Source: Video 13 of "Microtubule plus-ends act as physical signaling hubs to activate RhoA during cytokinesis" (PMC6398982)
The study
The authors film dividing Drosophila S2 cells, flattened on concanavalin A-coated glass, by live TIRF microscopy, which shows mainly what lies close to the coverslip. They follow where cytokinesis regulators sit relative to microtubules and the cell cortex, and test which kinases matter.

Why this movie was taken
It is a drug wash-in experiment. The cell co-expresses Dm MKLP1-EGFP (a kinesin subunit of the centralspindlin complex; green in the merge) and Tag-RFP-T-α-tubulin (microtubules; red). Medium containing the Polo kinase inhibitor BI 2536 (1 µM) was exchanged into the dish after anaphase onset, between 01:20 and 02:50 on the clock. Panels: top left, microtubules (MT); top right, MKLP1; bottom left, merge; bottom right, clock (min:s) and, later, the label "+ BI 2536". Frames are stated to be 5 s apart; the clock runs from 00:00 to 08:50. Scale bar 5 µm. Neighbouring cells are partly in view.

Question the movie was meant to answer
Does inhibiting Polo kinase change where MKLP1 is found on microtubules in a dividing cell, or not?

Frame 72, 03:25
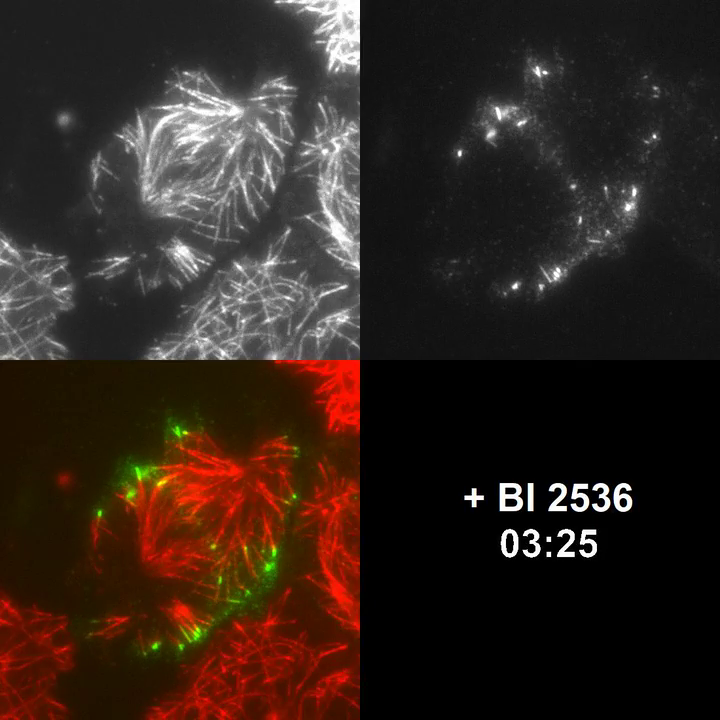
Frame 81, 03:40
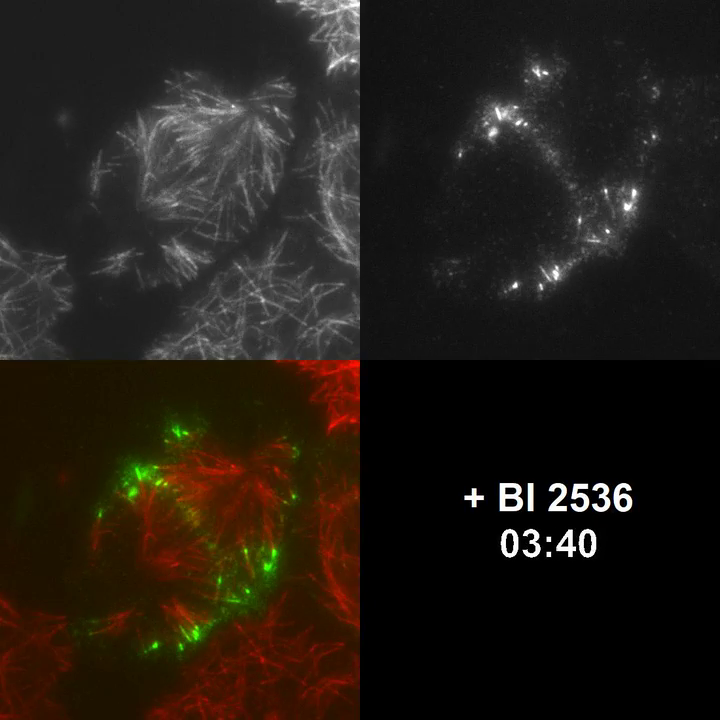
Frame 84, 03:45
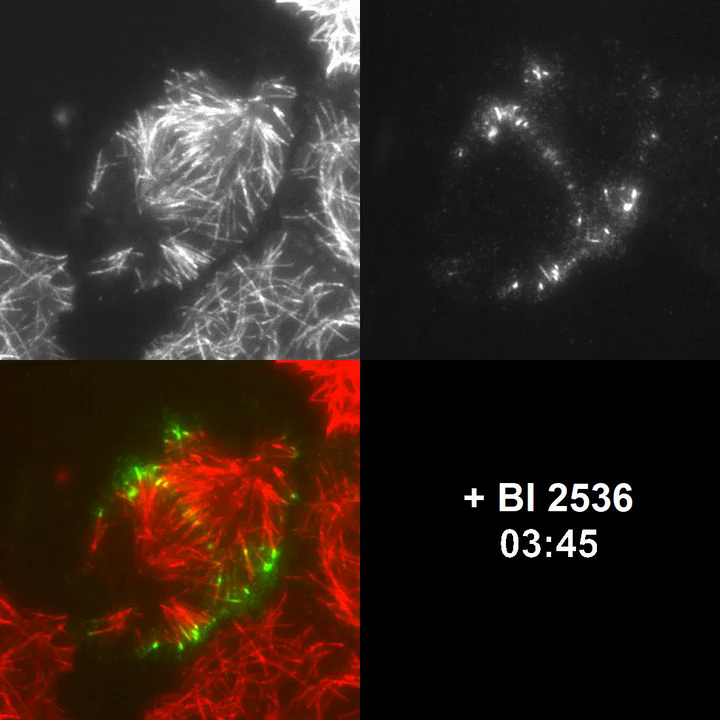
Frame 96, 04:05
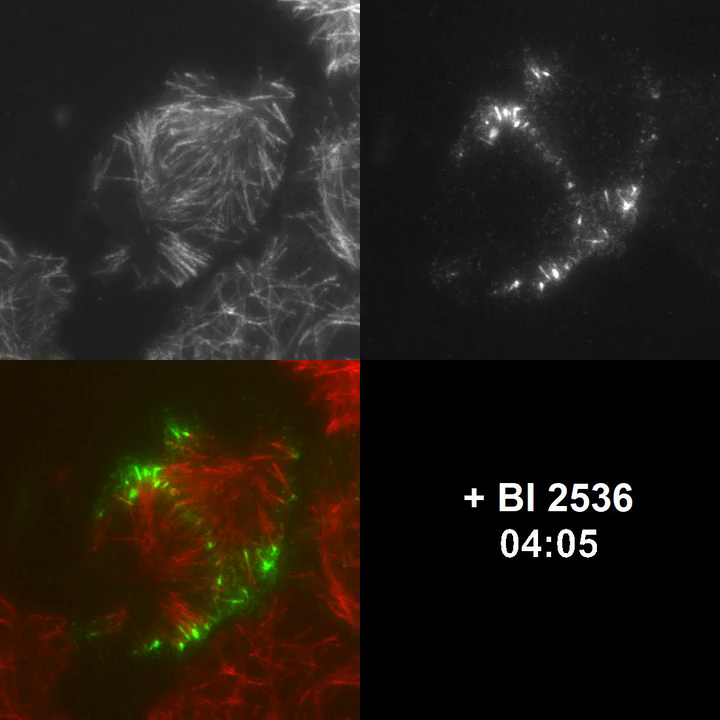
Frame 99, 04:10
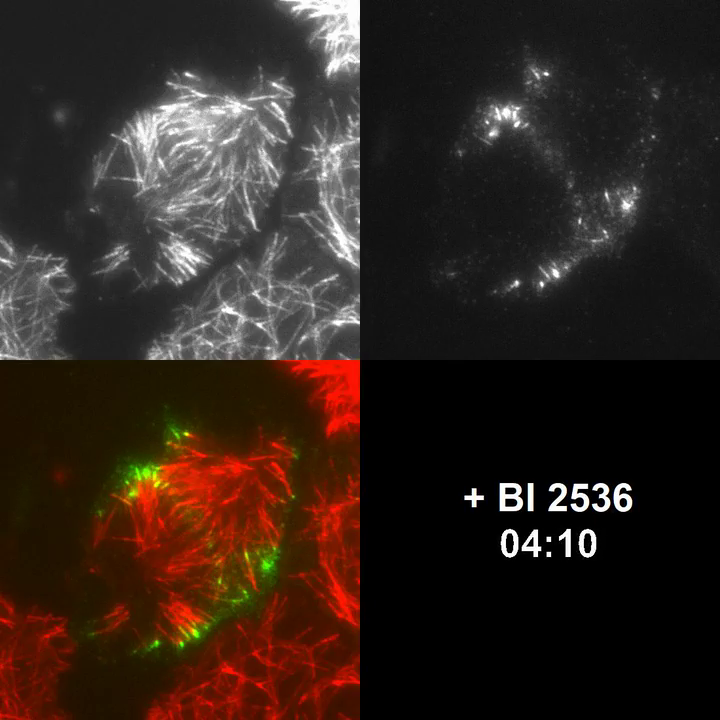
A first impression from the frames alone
Polar plus ends lose MKLP1 in BI 2536 while equatorial ends keep it. Seen: caps beyond the upper pole and beside the lower aster fade to near background between about 03:25 and 05:10. The flank clusters hold, and short microtubules remain where caps vanish. Later polar microtubules carry no obvious cap. Established: untreated S2 cells also move from all tips to equatorial tips by an unknown mechanism. Inference: polar-equatorial sorting of ends does not need continuing Polo activity and is not just loss of ends. Local Aurora B, a polar phosphatase or differences in microtubule lifetime are candidate selectors. The bias was already present when filming resumed, so only its later part is tested.

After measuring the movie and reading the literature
Pole-side tips lose MKLP1 despite Polo inhibitor
In one dividing fly cell given a Polo kinase blocker, the protein MKLP1 still disappeared from microtubule ends facing the cell poles while staying near the middle, much as in one untreated cell, but nothing in the movie shows that the kinase was fully blocked.

First, what is missing: this movie has no readout of Polo activity and no vehicle control, and it is a single cell. Polo independence is therefore an inference.

In dividing Drosophila cells the centralspindlin motor MKLP1 first caps astral microtubule ends all round the cell, then is kept mainly on ends near the equator. The source paper calls this patterning and leaves open how polar caps are removed. The first reader noticed that polar loss continues in a cell given the Polo inhibitor BI 2536.

The observation is confirmed. All four polar regions measured lose their caps while both flanks hold or rise; in two of the four, the top tuft and the left margin, microtubule signal stays level. Automatic detection of outward-facing ends is the firmest test. Polar ends stay at about 40 per frame, but the share carrying a cap drops from 0.32 to 0.07, while equatorial ends stay near 0.3. Both poles and bright microtubules alone show it. Against this, microtubules fade at the upper right and lower left, upper-pole ends become fewer, a group beside the furrow also dims, and crowding inflates the equatorial score. The timing also needs correcting: per end, most of the loss comes after 05:10, and polar ends were not yet depleted by capped share when filming resumed, although some polar signal was lost in the gap.

The interpretation is partly supported. One untreated cell sorts its tips at a similar pace, but its equatorial caps later weaken too, unlike the treated cell. One Polo-EGFP cell under the drug shifts to presumed equatorial margins, partly during the unfilmed gap, and its polar share rises again late. An Aurora B inhibitor removes caps everywhere. Continued ordinary patterning is the simplest reading. Residual Polo activity in the first minutes, or a mark set before wash-in, is not excluded: loss of active RhoA at this dose is reported to take about four minutes. None of the candidate selectors is tested.

The paper prints this cell in Fig 3D, where the 07:26 panel shows only equatorial bands. The passages read say BI 2536 does not affect tip localisation; I found no statement that patterning is independent of Polo. Human Plk1 work places the kinase downstream, in Ect2 recruitment, which fits. This is a modest extension of a known phenomenon, largely visible in the source figure.

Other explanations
1. Incomplete or late inhibition, or a Polo-dependent mark made before wash-in. For: part of the loss falls within the minutes needed for drug action (about 4 min for Rhotekin loss). Against: loss continues to 08:55. Likelihood 0.25; not excluded.
2. Loss of polar MTs or of TIRF contact. For: MT signal falls about 40% at the upper-right margin and lower left; upper-pole ends fall 15 to 9 per frame. Against: top tuft and left margin keep MT signal; lower-pole ends rise 26 to 32 per frame; bright MTs lose caps. Contributes locally; as sole cause 0.08.
3. Bleaching, drift or display scaling. Against: flanks hold or rise, background flat, MT flicker is in the other channel. 0.02.
4. BI 2536 itself strips polar caps. Against: the untreated cell does the same and the paper calls it normal. 0.05.
Selectors (local Aurora B, polar phosphatase, MT lifetime): untested. Aurora B inhibition removes caps everywhere, which shows a need for caps, not a spatial selector.

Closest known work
Nearest: PMC6398982 (opened, source): same sorting in untreated cells and this treated cell's endpoint in Fig 3D. Left as new: the time course of polar cap loss under BI 2536, the evidence that many of the polar ends persist, and the unstated inference about Polo. It cites Vale et al. 2009 for untreated MKLP1; my search did not return that paper. PMC2680336 and PMC2680334 (opened, passages): human Plk1 phosphorylates HsCyk-4 to recruit Ect2, downstream of centralspindlin placement; no sorting of astral tips in those passages. PMC4248065 (opened, passages): BI 2536 or polo mutation mislocalises the chromosomal passenger complex and lowers Aurora B activity in Drosophila, with 2 h treatment or mutants rather than acute anaphase wash-in. PMC7401816 and PMC8490981 (abstracts only): polar relaxation via dynein or Aurora B; different readouts.

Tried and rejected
Bleaching, background and display scaling. Wholesale loss of polar ends. Sliding of the main polar caps. Sensitivity to polar boundary, cap threshold and MT brightness. Video 2 with the looser boundary keeps a polar signal share near 0.2 until late because a flank cluster lies in the polar zone; the stricter boundary gives 0.13 -> 0.00. Video 18 unscorable, Video 17 has no MKLP1. No activity readout or vehicle wash-in exists among the movies listed, so inhibition in this cell could not be tested. Searches found no paper testing Polo in tip sorting.

